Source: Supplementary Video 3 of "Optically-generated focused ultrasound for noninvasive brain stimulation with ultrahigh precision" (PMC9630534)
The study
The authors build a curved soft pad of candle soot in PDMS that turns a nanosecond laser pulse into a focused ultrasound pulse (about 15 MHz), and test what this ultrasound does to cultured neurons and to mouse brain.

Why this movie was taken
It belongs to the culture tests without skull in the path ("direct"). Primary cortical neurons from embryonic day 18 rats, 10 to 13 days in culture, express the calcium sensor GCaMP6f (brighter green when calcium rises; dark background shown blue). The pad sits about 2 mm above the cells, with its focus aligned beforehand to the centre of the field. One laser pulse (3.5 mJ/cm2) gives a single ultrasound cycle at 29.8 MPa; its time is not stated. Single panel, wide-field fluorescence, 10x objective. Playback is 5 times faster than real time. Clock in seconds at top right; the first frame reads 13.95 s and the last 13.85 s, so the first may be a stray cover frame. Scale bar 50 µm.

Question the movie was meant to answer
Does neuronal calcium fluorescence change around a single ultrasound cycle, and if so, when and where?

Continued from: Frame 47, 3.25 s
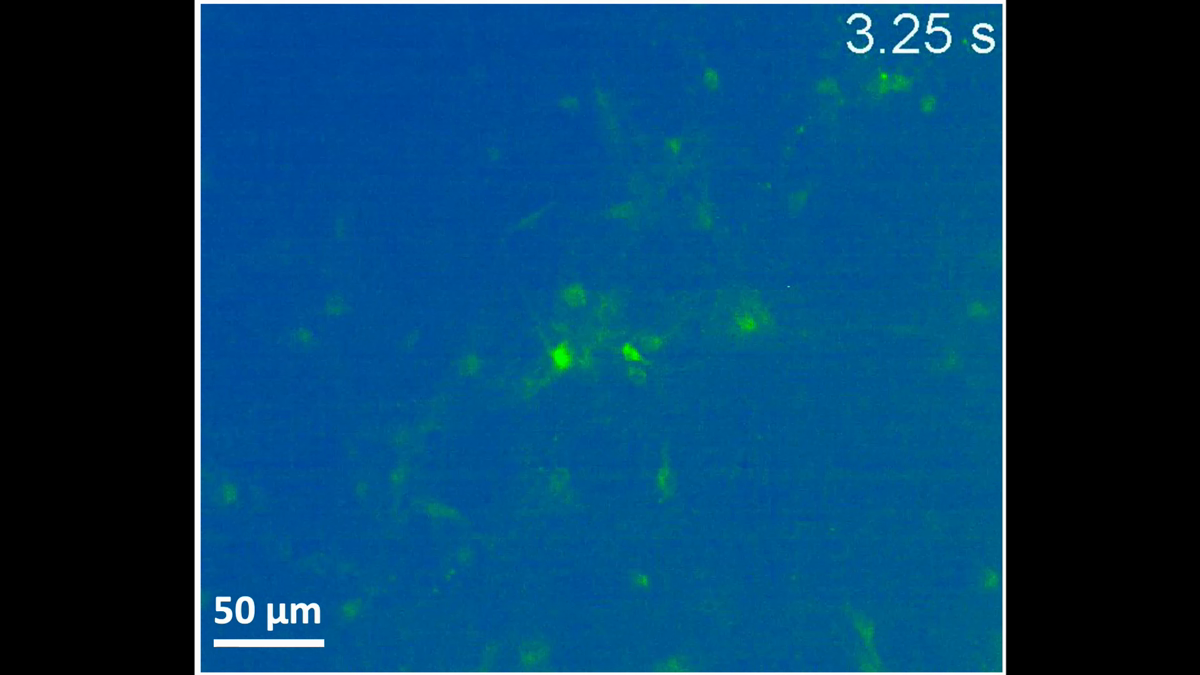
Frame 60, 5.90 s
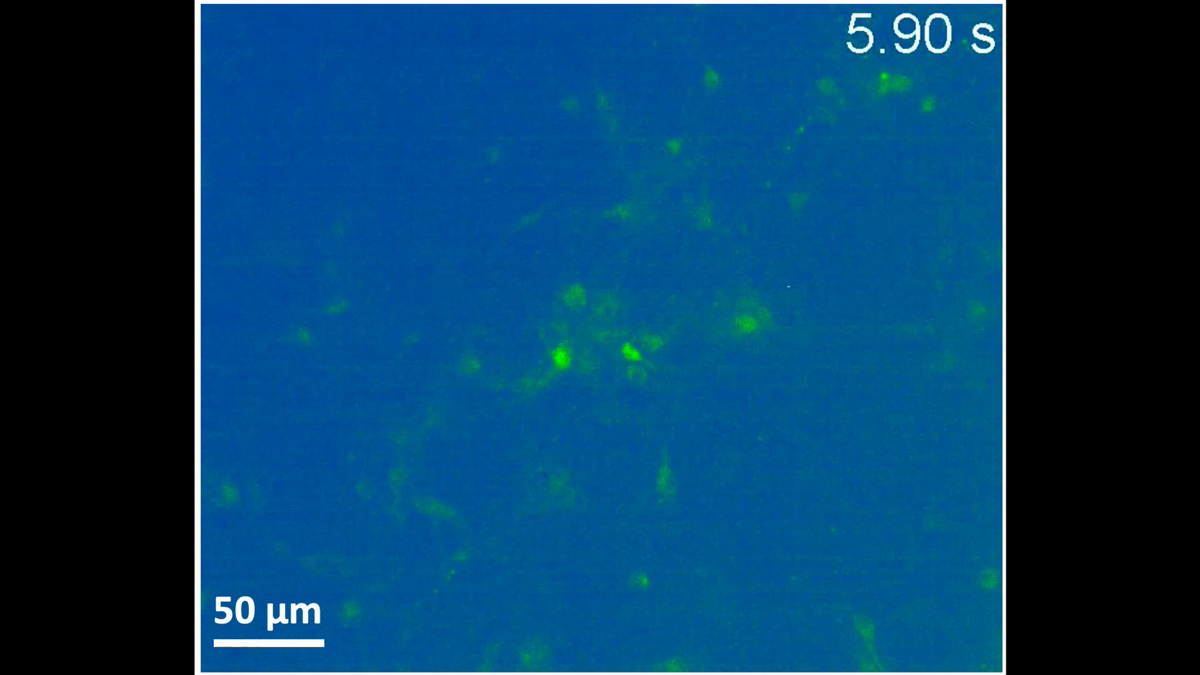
The two central somata now behave differently, almost six seconds after one ultrasound cycle: the left one is slowly clearing calcium while the right one holds a plateau. The left soma falls from about four-fifths to three-fifths of its peak and its bright area contracts, while the right soma stays within about a tenth of its maximum and its short process keeps its signal. The left cell's thin process is almost gone.

The left decline is interrupted only by a small bump near 5.3 to 5.4 s, about a tenth of its peak, so large, well-separated bursts are an unlikely cause of the long signal, though steady firing could look this smooth. Recurrent synaptic input is one candidate: with a related fibre emitter driven by short pulse trains, blocking synapses shortened the calcium decay from about 32 to 10 s (PMC9669258). A slow tail also fits a large calcium load being removed gradually. In other neurons, mitochondria take up such loads and return calcium to the cytosol over many seconds; a small persistent influx would look similar. Both somata keep their outlines and signal, which argues against rupture but cannot exclude milder membrane damage.

The tapered soma and outer cells stay at their earlier levels, so the prolonged rise has not visibly recruited the wider network.

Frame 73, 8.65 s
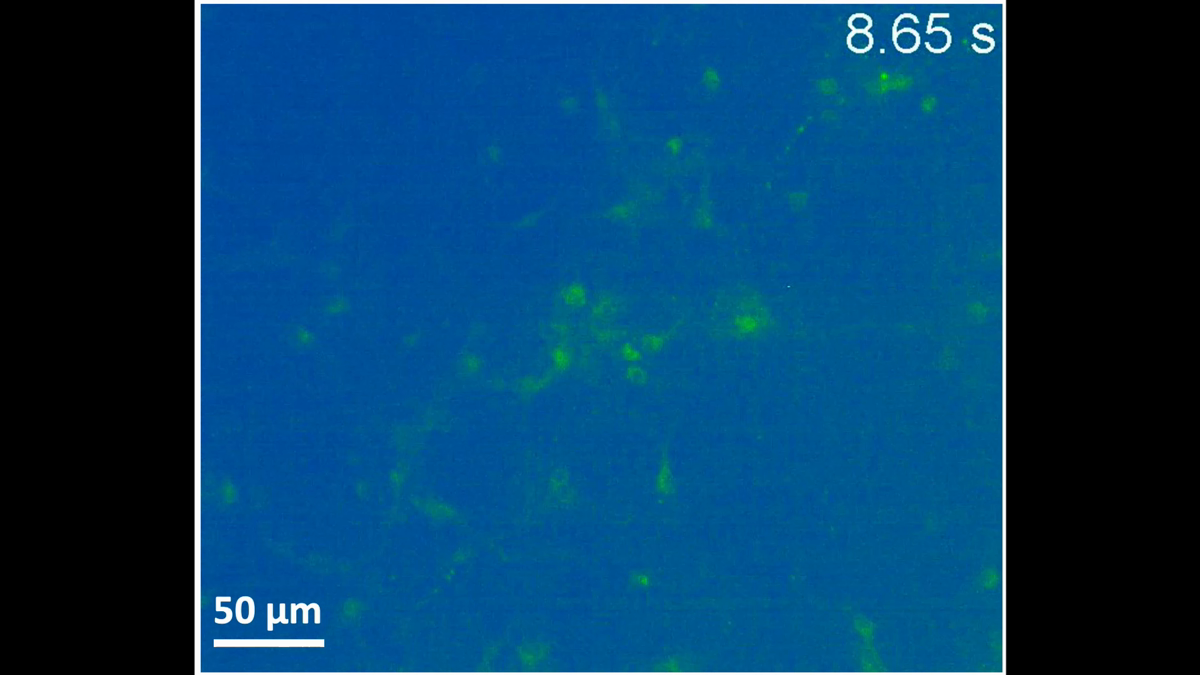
Both responding neurons are now bringing their calcium down, and the change comes at about the same moment, near 6 s. The right soma ends its plateau there and the left soma's decline steepens; both then fall at a similar pace until about 8 s, and by 8.65 s the left keeps about a quarter of its rise and the right about two-fifths.

A shared downturn after different earlier time courses would fit a common drive ending, such as recurrent synaptic firing; two cells finishing mitochondrial release or a lingering influx independently would have to coincide. That is a guess from one pair of cells. Near-saturated GCaMP6f could also have flattened the top of the right cell's signal and hidden an earlier fall. Its recovery now argues against a permanent unchecked leak in this cell as well, though a pore that reseals remains possible.

The process running from the left soma toward the lower left brightens slightly again at 8.65 s while the soma stays level, a small local event of unknown origin. The brightest resting soma, right of the cluster, stands out again as the responders dim. The tapered soma and outer cells show no delayed rise.

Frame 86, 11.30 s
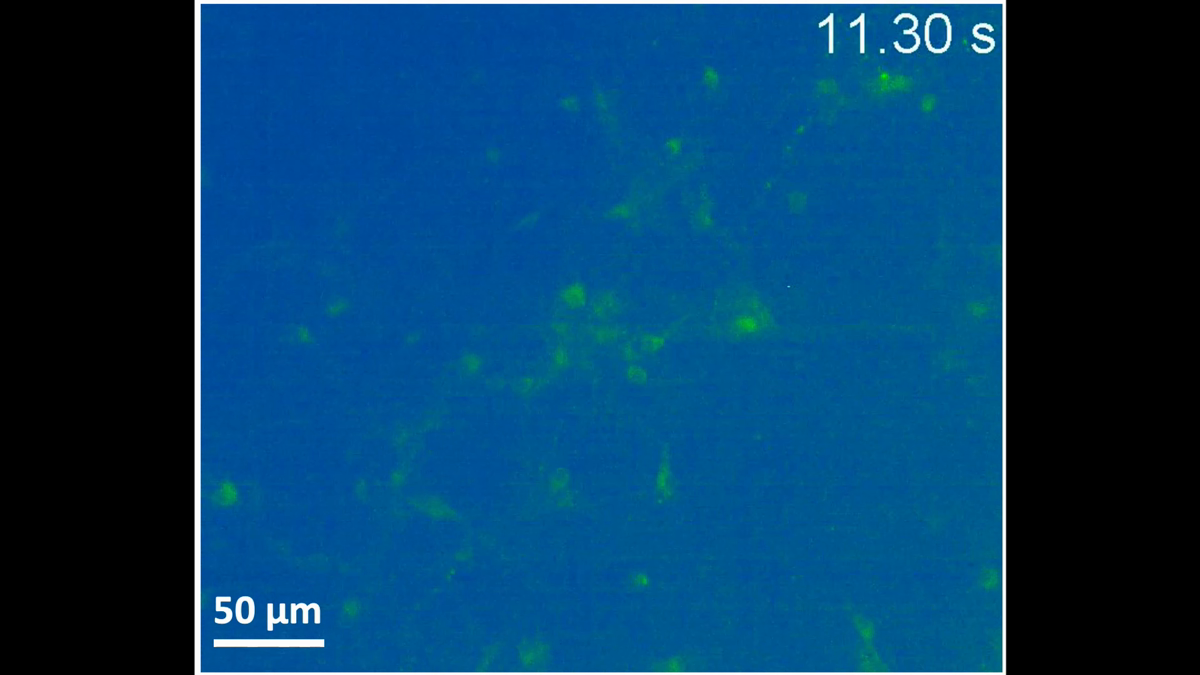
The two central neurons have cleared most of their extra calcium: by 11.30 s each keeps only about a tenth of its peak rise, and the right one is a faint spot. The near-complete recovery fits pumps and exchangers finally outpacing any residual entry or mitochondrial release, and further argues against a lasting membrane leak.

Meanwhile an outlying soma at the far left edge, roughly 160 µm from the left responder, takes up calcium. It is at its resting level at 9.10 s, clearly raised at 9.25 s, brightest near 10.25 s and still raised at 11.30 s. Synaptic relay takes milliseconds, so a direct consequence of a pulse nine seconds earlier is unlikely. Spontaneous firing is probably simpler, though slow signalling between cells, including through glia, is possible.

This cell's abrupt, seconds-long rise also shows that such a time course need not be specific to ultrasound, although its rise is less than a third as large as the left responder's. The case for the central response therefore rests on its size, timing and clustering, in a single trial.

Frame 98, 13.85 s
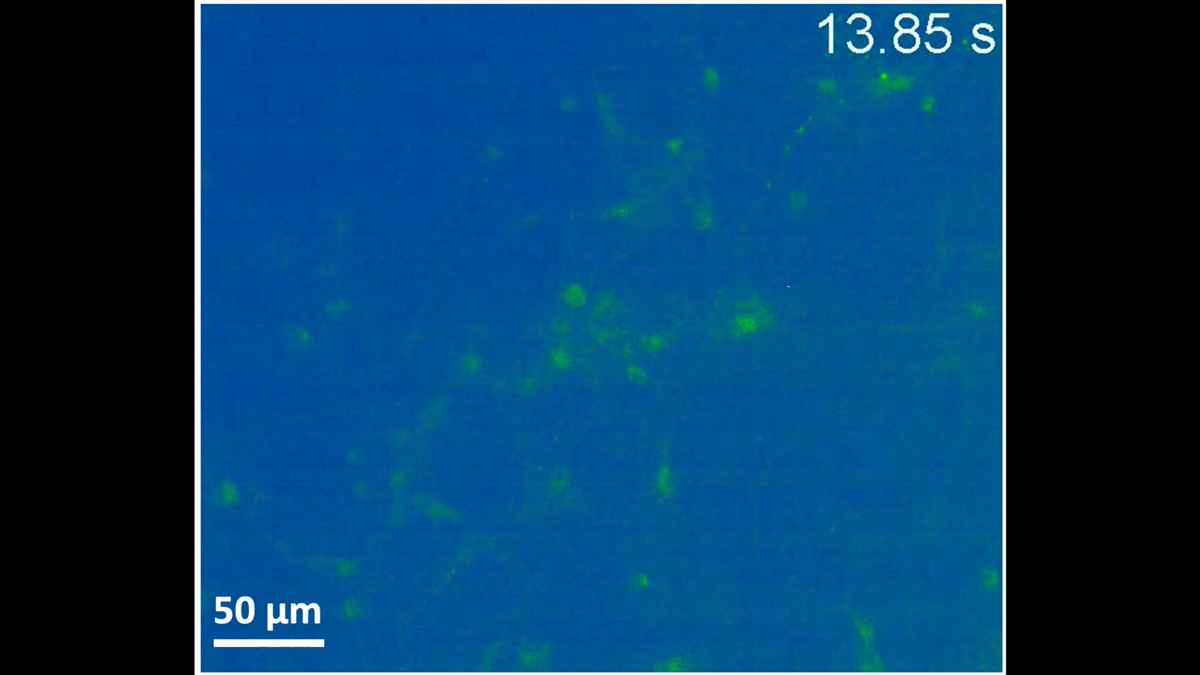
The network is near its resting pattern, but the left responding neuron takes up calcium a second time, with no new pulse. It had almost returned to rest by 12.9 s, then rises abruptly by 13.25 s to about a fifth of its first peak and stays raised at 13.85 s. The right responder and the haze between them do not follow, so the cluster as a whole does not repeat its response.

Other cells are active too. A soma about 55 µm to the lower left of that neuron brightens by 12.40 s and has largely faded by 13.85 s. Another, about 130 µm away, rises by 13.25 s, within the same third of a second as the left neuron, so these two may share an input or coincide by chance. The far-left soma keeps dimming. Sparse spontaneous firing would produce modest events like these, though late synaptic or glial effects cannot be excluded.

That the left neuron can rise unprompted weakens the argument from one trial; that its unprompted rise is small and solitary supports something different at time zero. Recovery of both responders favours reversible calcium entry, but one trial without a sham pulse cannot prove causation, identify the channel or exclude subtle, resealed membrane damage.

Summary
These cortical neurons hold cytosolic calcium low with pumps and exchangers; GCaMP6f brightens when entry or store release outpaces clearance. From -5.95 to -0.20 s the network was quiet. At 0.00 s, the labelled stimulation, a flash overlaid the cells, probably light from the pulse, since resting somata kept their own signal beneath it. By 0.30 s calcium had risen in the central cluster, in a left soma, a right soma, the haze between them and a thin neurite. The haze peaked near 0.65 to 0.8 s and the left soma near 1.3 to 1.75 s. By 3.25 s haze and thin neurite were down to about a third, while the right soma held a plateau; near 6 s both somata began to fall at a similar pace. By 11.30 s each kept about a tenth of its rise. The left soma then rose again near 13.25 s, to about a fifth of its first peak, and separate outlying cells rose between about 9.25 and 13.25 s. The 13.95 s opening frame shares these late rises, so it is almost certainly a late cover frame.

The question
Yes: calcium fluorescence rises within 0.3 s of the single cycle, in a patch about 60 µm wide near the presumed focus, and lasts for seconds. The movie answers when and where fairly clearly but cause only partly. The frames at -3.10 and -0.20 s show the quiet baseline; 0.30 and 0.65 s show onset; 5.90 s shows persistence; 8.65 and 11.30 s show recovery. The flash hides the exact onset, and the focus is not marked. Chance activity remains possible in a single trial, because an outlying cell and the left responder itself later rose unprompted, though much less. Support comes from the study's transcranial movie, where one neuron in another culture also rises after the pulse, peaks near 2 s and decays over many seconds. With related fibre emitters, one sub-microsecond acoustic pulse raised neuronal calcium, while for pulse trains light alone did not and tetrodotoxin abolished the response (PMC8277806, PMC9669258). Neither movie includes a sham, so repeated trials and light-only controls in this setup are still needed.

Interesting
1. Only some clustered cells respond strongly: the left and right somata rise together, while the ring-shaped soma next to the right one and the tapered soma change little. Both responders were dim at rest. Channel content, connectivity or health could differ. The selectivity is fairly certain, its cause unknown. Repeat pulses while shifting the focus, with synaptic blockers, then stain for candidate channels.

2. The responding somata stay bright for about six seconds and then turn down at nearly the same time. A shared synaptic drive that ends would explain this, and synaptic block shortens such responses with a related emitter (PMC9669258); mitochondrial buffering, store release, resealing pores or a saturated sensor are alternatives. The duration is certain, the shared cause a guess from two cells. Test with synaptic blockers, patch recording, tetrodotoxin, calcium-free medium, store and mitochondrial blockers, and propidium iodide.

3. Scattered cells rise late, after a quiet baseline, and the left responder rises again with one of them. This could be spontaneous firing, pulse-altered excitability or slow glial signalling; I favour the first with low confidence, since the baseline was under six seconds. Compare event rates over minutes with sham pulses, and block purinergic receptors.

